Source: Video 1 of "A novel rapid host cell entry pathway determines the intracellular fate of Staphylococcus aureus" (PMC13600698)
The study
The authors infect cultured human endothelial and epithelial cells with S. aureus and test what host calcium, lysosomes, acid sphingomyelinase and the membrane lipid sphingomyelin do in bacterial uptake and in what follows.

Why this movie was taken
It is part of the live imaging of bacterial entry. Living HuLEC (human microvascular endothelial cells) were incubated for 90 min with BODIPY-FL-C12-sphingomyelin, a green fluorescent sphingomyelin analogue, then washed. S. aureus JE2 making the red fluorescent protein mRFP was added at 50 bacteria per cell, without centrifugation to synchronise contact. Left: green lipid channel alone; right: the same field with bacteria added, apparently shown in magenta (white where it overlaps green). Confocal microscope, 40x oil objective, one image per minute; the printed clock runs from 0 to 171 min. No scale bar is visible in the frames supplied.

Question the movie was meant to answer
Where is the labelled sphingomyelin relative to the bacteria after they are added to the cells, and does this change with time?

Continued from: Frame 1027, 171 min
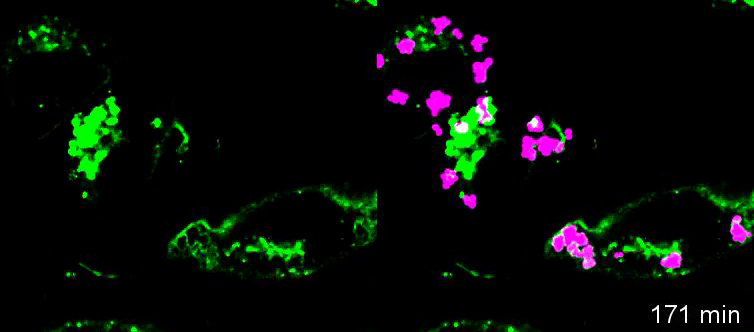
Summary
Endothelial cells hold BODIPY-sphingomyelin, or its labelled products, in their margins and in perinuclear puncta whose identity (endosomes, lysosomes or Golgi) is not marked. Membrane around bacteria could come from either pool. At 0 min the cells are essentially free of bacteria, and the first ones settle by 1 to 2 min. From about 14 min, cells surround individual cocci and clusters with labelled membrane, often as lobed folds that become close rims within one to three minutes. Such events recur at 27 to 31, 33 to 36, 43, 51 to 53, 55 to 59, 64 to 67, 82 to 90 and 125 to 128 min. Many rims form far from bright vesicles, so plasma membrane is probably their main source. The cluster wrapped at 126 min then passes inside the central cell's labelled outline and lies rimmed against its perinuclear lipid from about 143 min to the end, the best evidence for uptake. The honeycomb beside that cell also lasts to 171 min, whereas rims on the upper clumps fade. Several clumps more than double in area in place, consistent with bacterial division. The right-hand cell's lipid mass, margin and attached bacteria travel together across about two-thirds of the field, so much of their apparent convergence with other bacteria is probably cell migration. Total lipid signal triples by about 20 min, drops by about a third between 30 and 36, and ends near a sixth of its peak.

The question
The movie answers it partly. Labelled lipid is not around bacteria at first contact; it later surrounds many of them, tightly and locally, and then persists, fades or gives way to contact with lipid-rich vesicles. One left-hand bacterium stays bare for over 70 min near wrapped ones, which argues against bleed-through. The time course is clear for individual bacteria. However, one optical plane cannot prove closure, uptake or fusion. Falling total signal may reflect focus, bleaching, retraction or lipid loss, but it does not explain all fading: the upper clumps lose their rims while the left-hand rims strengthen. Because the fluorophore stays with ceramide, the movie shows neither sphingomyelin cleavage nor whether sphingomyelin is required.

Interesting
1. Waits before wrapping vary from about 5 to 40 min (25 and 36 min for two left-hand neighbours, 6 min for others), yet rims usually form within one to three. A local trigger, perhaps calcium or lysosome exocytosis, may set the timing; S. aureus alpha-toxin causes both in these endothelial cells [PMC8358437]. I am fairly sure of the pattern, not of the cause. Faster volumetric imaging with a calcium reporter and a surface-exposed lysosomal marker would test this.

2. Enclosure can stall, reverse or be lost. The margin loop at 75 min opens by 78, is a clear ring at 111 to 114 and is broken by 116 to 118; rims on the upper clumps fade over tens of minutes, and two of these clumps enlarge meanwhile. Cups may need a separate sealing step, growing clumps may outgrow a partial wrap, or vacuoles may rupture; moderate confidence that the loss is real. A membrane-impermeant bacterial stain and a vacuole-rupture reporter would separate these.

3. Wrapped bacteria meet perinuclear lipid in different ways. The 126-min cluster is brought in with its rim and stays; the outer-left cluster loses its rim before the mass reaches it and afterwards shows only transient caps; the bacterium between mass and margin keeps its cap from about 121 min. This may be stable delivery versus reversible docking; low to moderate confidence. Markers for lysosomes, late endosomes and Golgi, with a preloaded lumenal dye and 3D imaging, would identify the compartment and distinguish docking from fusion.

